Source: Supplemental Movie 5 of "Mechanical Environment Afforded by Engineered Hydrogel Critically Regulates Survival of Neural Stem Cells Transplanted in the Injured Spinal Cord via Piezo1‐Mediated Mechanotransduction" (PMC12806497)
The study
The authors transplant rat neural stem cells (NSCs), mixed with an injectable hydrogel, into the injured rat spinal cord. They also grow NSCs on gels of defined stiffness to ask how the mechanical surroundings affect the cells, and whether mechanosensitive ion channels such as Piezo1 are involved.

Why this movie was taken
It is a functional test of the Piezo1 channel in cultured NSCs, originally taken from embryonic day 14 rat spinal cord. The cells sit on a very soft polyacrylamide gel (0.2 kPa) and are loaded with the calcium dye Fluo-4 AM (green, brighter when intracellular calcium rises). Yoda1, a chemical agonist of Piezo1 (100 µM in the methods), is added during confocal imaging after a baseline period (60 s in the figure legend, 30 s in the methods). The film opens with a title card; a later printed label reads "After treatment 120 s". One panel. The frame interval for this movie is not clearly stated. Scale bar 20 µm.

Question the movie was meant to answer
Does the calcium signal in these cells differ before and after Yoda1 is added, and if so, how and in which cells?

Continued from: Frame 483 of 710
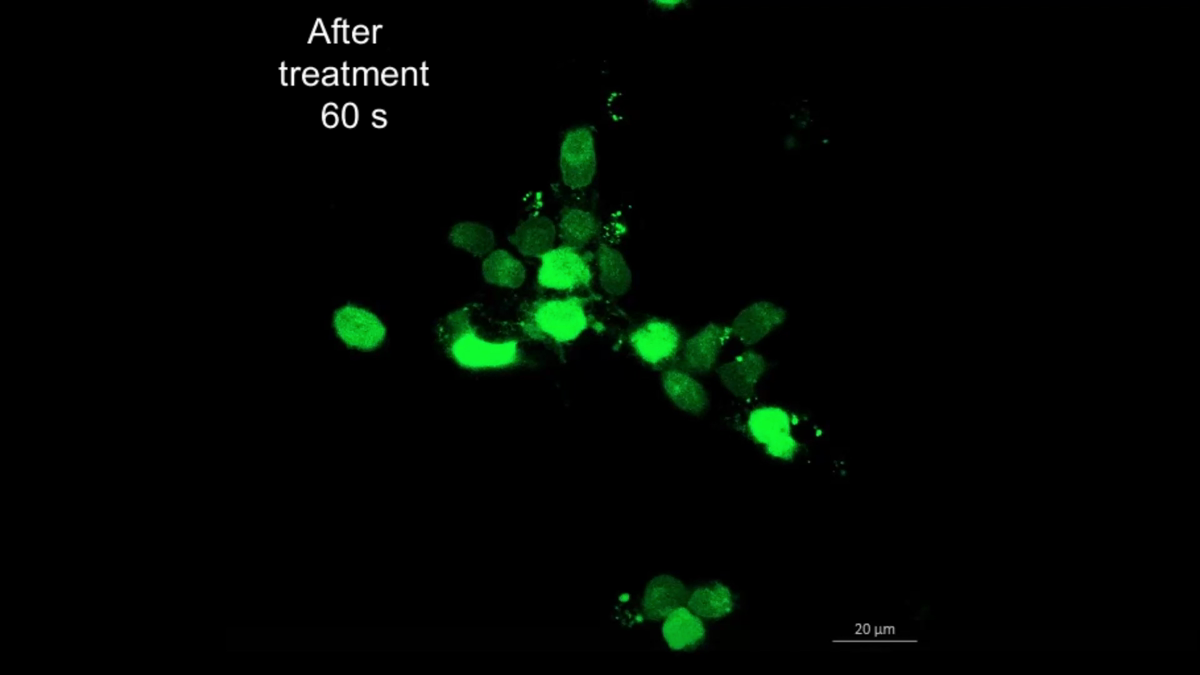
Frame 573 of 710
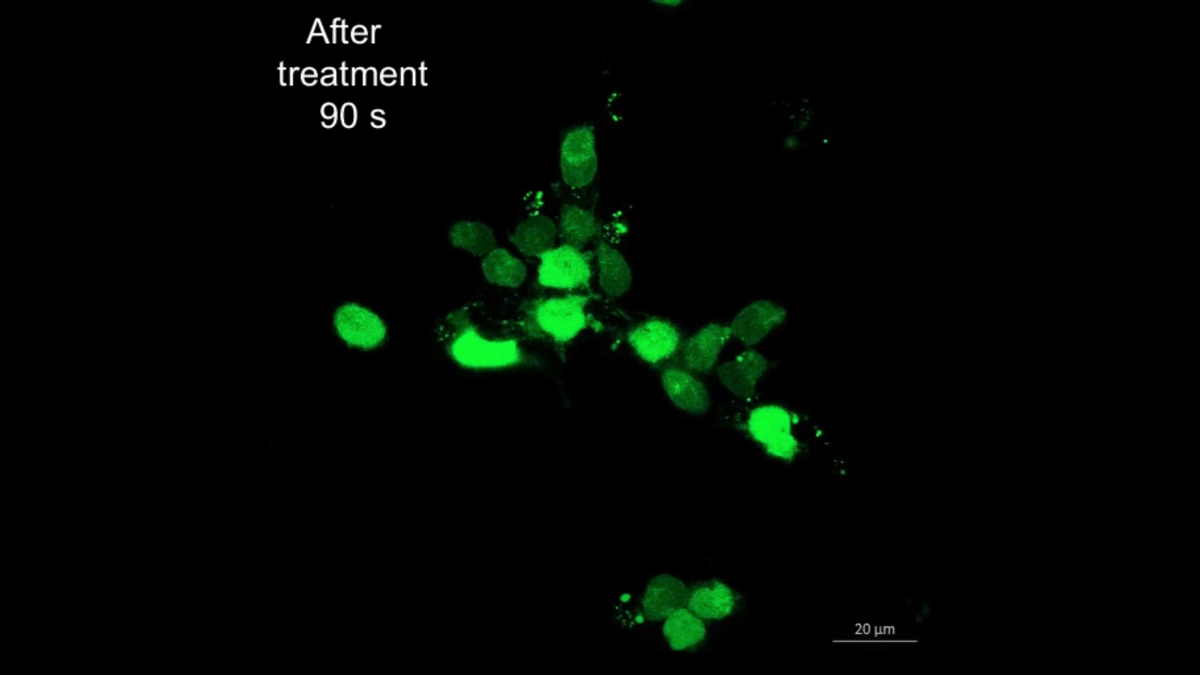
The neural stem cells now mostly cycle calcium that is already high rather than starting new large spikes. The lobed cell dips twice and recovers each time, about 14 s apart, and the isolated cell rises by about a fifth and then loses much of that gain. Quiet cells imaged at the same moments stay flat, so these swings are not focus drift. Each cell keeps its own pace, which suggests stores or channel gating cycling on top of continued entry.

The right-hand cell of the trio brightens gradually from the start of the interval and levels off toward its end, while the lowest cell beside it dims until the two are nearly equal. Their third partner stays dim, so this is not a shared shift in focus. A fast gap-junction wave would not take this long, though slow messenger transfer could; late Piezo1 entry in a less sensitive cell fits equally well.

The rim of the cell at the field margin, bright since soon after the first responders, fades by roughly half, so that cell is probably clearing calcium. The crescent stays saturated, while its neighbour returns to about its level before the flash, suggesting working pumps there.

The rounded cell already bright before Yoda1 dims modestly. Most dim cells remain unresponsive under the 90 s label, so lasting differences in channel number or excitability look more likely than slow drug arrival.

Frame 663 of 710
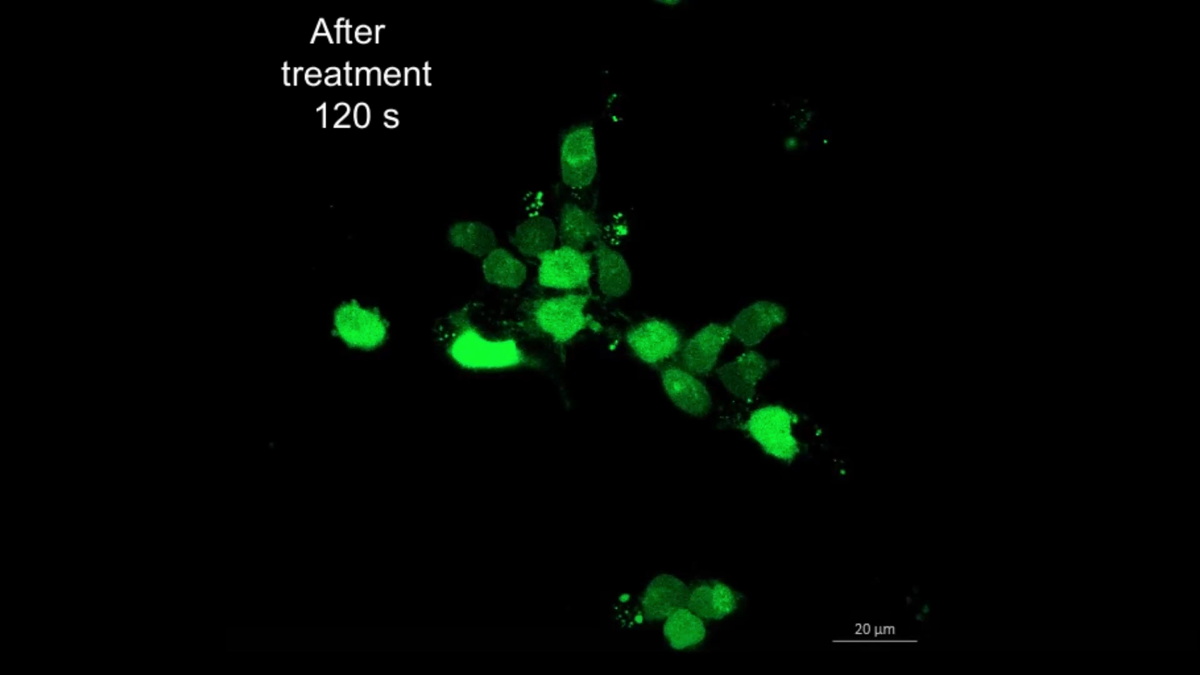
The responding neural stem cells are now clearing calcium slowly, while one that stays loaded begins to change shape. The isolated cell, smooth at the start, grows small blebs around its edge by mid-interval and keeps them as its Fluo-4 stays high or rises slightly. Neighbouring outlines hold, so a focus shift is unlikely to be the whole cause. Sustained calcium can activate myosin and calpain, and probably strains or weakens the membrane-cortex link here; swelling from cation entry or overload at 100 µM Yoda1 could do the same.

The lobed and oval cells dim gradually, and the chain-end cell loses a little signal, so extrusion and store uptake now slightly exceed entry. The dim cells hold steady, arguing against general bleaching, and none newly fires. The crescent stays saturated.

The trio's right-hand cell fades on its inner side but stays bright on its outer side, with a sharp boundary; it may be two overlapping cells rather than one, as I assumed.

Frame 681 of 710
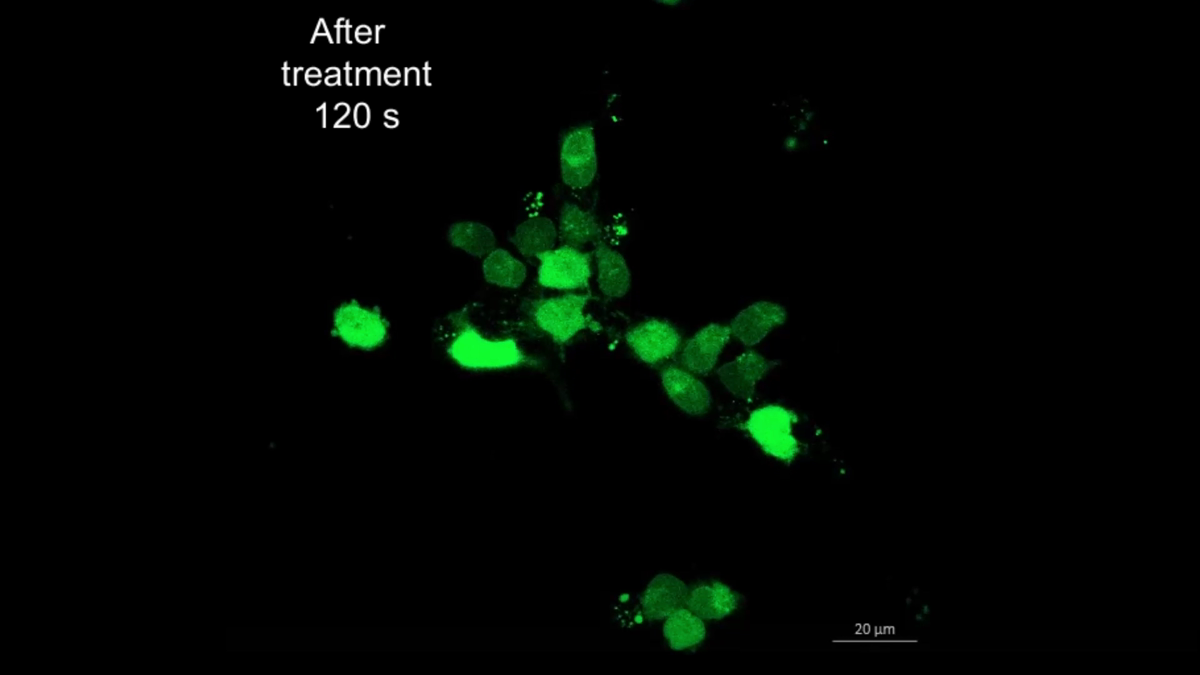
The chain-end neural stem cell reloads with calcium while the rest of the culture holds nearly steady. Its Fluo-4 steps up over about two scans, some 4 s, until the body and attached lobe are again close to saturation, and then holds there. This reverses the small loss noted earlier, so its clearance had only briefly outpaced entry. A step that quick favours a renewed burst of store release or channel opening over a slow failure of extrusion, though store-operated entry could contribute and the sources cannot be told apart here. Its dim neighbours do not follow, which argues against a focus change or calcium spreading between them.

The isolated cell keeps its blebs and high calcium without obvious further change, so its strained cortex has neither recovered nor visibly failed. The crescent remains saturated, and no dim cell newly fires under the 120 s label. The response therefore remains confined to a subset of cells; without a Piezo1 blocker or vehicle control, channel differences are only one explanation.

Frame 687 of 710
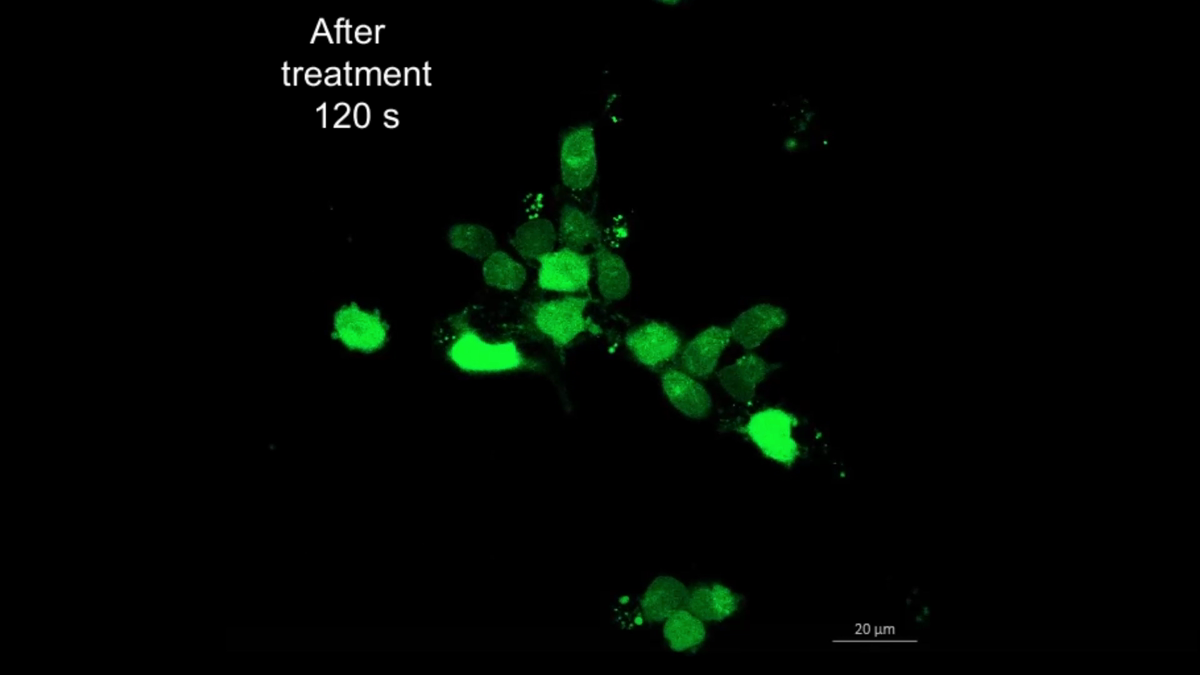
The neural stem cells hold nearly the same calcium pattern through this short interval: cells already high stay high, and quiet ones stay quiet. The chain-end cell keeps its reloaded Fluo-4 signal near saturation, so its latest rise has not yet reversed. The crescent is still saturated, which would hide any partial recovery, and the oval and lobed cells stay at intermediate levels, with influx and clearance probably close to balance.

The isolated cell looks slightly dimmer but keeps its blebs. Slow extrusion could explain this, as could slight dye leak or a focus change, since the field also shifts a little; I would not call it recovery. Its body still holds strong Fluo-4, so the membrane has probably not ruptured, because dye should then escape quickly. Blebbing here therefore looks more like cortical strain than completed cell death, though its later fate is unknown.

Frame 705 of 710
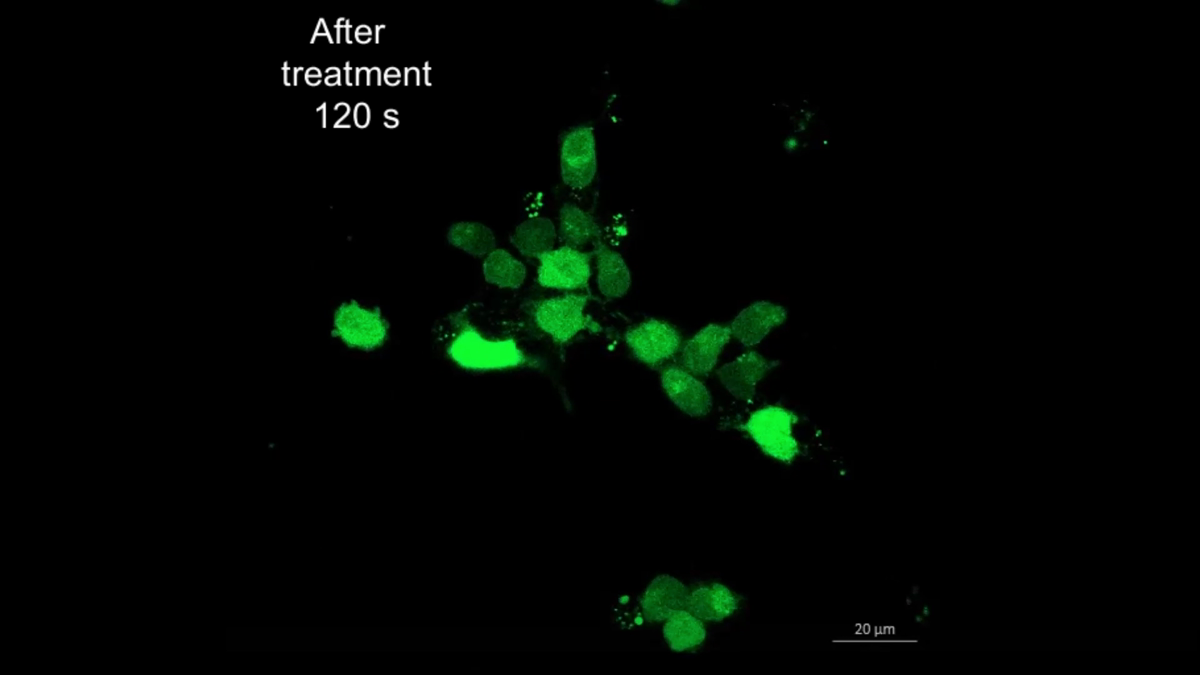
The neural stem cells end the film with calcium still divided between responders and quiet cells. The chain-end cell loses a little signal, enough that its body is no longer uniformly saturated, so clearance may again be slightly ahead of entry. The isolated cell dims by about a tenth but keeps its blebs and most of its Fluo-4, so its cortex has not visibly recovered and its membrane still appears to retain dye. It has risen and fallen repeatedly since its first spike, so this is probably another falling phase rather than a final recovery. A small shift of the field could contribute to both losses. The crescent cell remains saturated, and no quiet cell newly fires.

Across the film, Fluo-4 rose after the labelled addition in only some cells, with staggered onsets and outcomes ranging from near-complete recovery to repeated rises or a lasting plateau. That fits functional Piezo1 with cell-to-cell differences in entry, store release and clearance. In the study's separate DMSO film on a comparably soft gel (0.25 kPa), no cell rose by more than about 15%, so purely spontaneous activity is an unlikely source of so many large rises. Without a timed vehicle addition or a blocker, this still does not prove that Piezo1 is responsible.

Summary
Neural stem cells keep cytosolic calcium low by pumping it out and into stores. Yoda1 is known to favour opening of Piezo1 (PMC4456433), which lets calcium in; stores may then amplify that entry. Before treatment (−30 s label), nearly all cells held steady, low to moderate Fluo-4, except one already bright cell.

The labels step at even intervals, so if each block is 30 s, approximate latencies can be read. The crescent-shaped cell rose first, about 17 s after the labelled addition, and the lowest trio cell began soon after. Under the 30 s label came the oval cell (upstroke near 37 s), the isolated cell and a cell cut by the field margin (both near 41 s), the lobed cell (near 47 s) and the chain-end cell (near 54 s), several with a slow foot before a steep upstroke. Responses then diverged. Under the 60 s label the lobed cell, which had fallen, rose again, and a body touching the crescent flashed and faded. The margin cell dimmed under the 90 s label. From about 120 s the isolated cell blebbed, several responders had partly cleared calcium, and the crescent stayed saturated. Entry, release and clearance were therefore balanced differently in each cell.

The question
Yes, the signal differs after addition, but only in some cells. Seven of roughly 20 rose clearly for tens of seconds or longer, counting the margin cell seen only as a rim, and one more flashed transiently. Part of the trio's right-hand cell rose slowly and fell again, and a dim cell beside the lobed one crept up by about two-thirds. Most others stayed within about a quarter of baseline, even when touching responders. Frame 207 shows the baseline, frames 291 to 393 the recruitment, and frames 663 and 705 the persistent differences.

The movie answers the before-and-after question clearly for individual cells, but attribution to Piezo1 only partly. The study's DMSO film on a 0.25 kPa gel shows no cell rising by more than about 15%, which makes spontaneous activity an unlikely explanation, but that is not a timed vehicle addition. There is no blocker or knockout here, saturation hides the peak size, and one stiffness cannot show a stiffness effect.

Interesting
First, several responders cycled after their first rise, each at its own pace: the lobed cell at irregular intervals of roughly 10 to 20 s, the isolated cell at about 30 s for its first cycles, and the chain-end cell more slowly and irregularly. Quiet cells stayed flat, so focus drift does not explain this. Entry could be driving cycles of store release. I am confident of the repeated rises, less of any fixed period, and much less of the mechanism. Thapsigargin, calcium-free medium and a store-operated entry blocker, tested separately with faster imaging, would help separate the sources.

Second, the isolated cell blebbed while its calcium stayed high. This could reflect myosin contraction, calpain cleavage of cortical links, swelling or early toxicity. The blebbing is fairly certain, its cause is not. Lower Yoda1 doses, blebbistatin or calpain inhibition, and a membrane-integrity dye with longer follow-up would test it.

Third, the cell bright before treatment was clearly dimmer by frames 663 and 705, while many quiet cells were not. It may have been ending a spontaneous calcium elevation or leaking dye; bleaching or focus could contribute. My confidence in a calcium change is low to moderate. A ratiometric indicator, a longer baseline and a vehicle control would distinguish these.

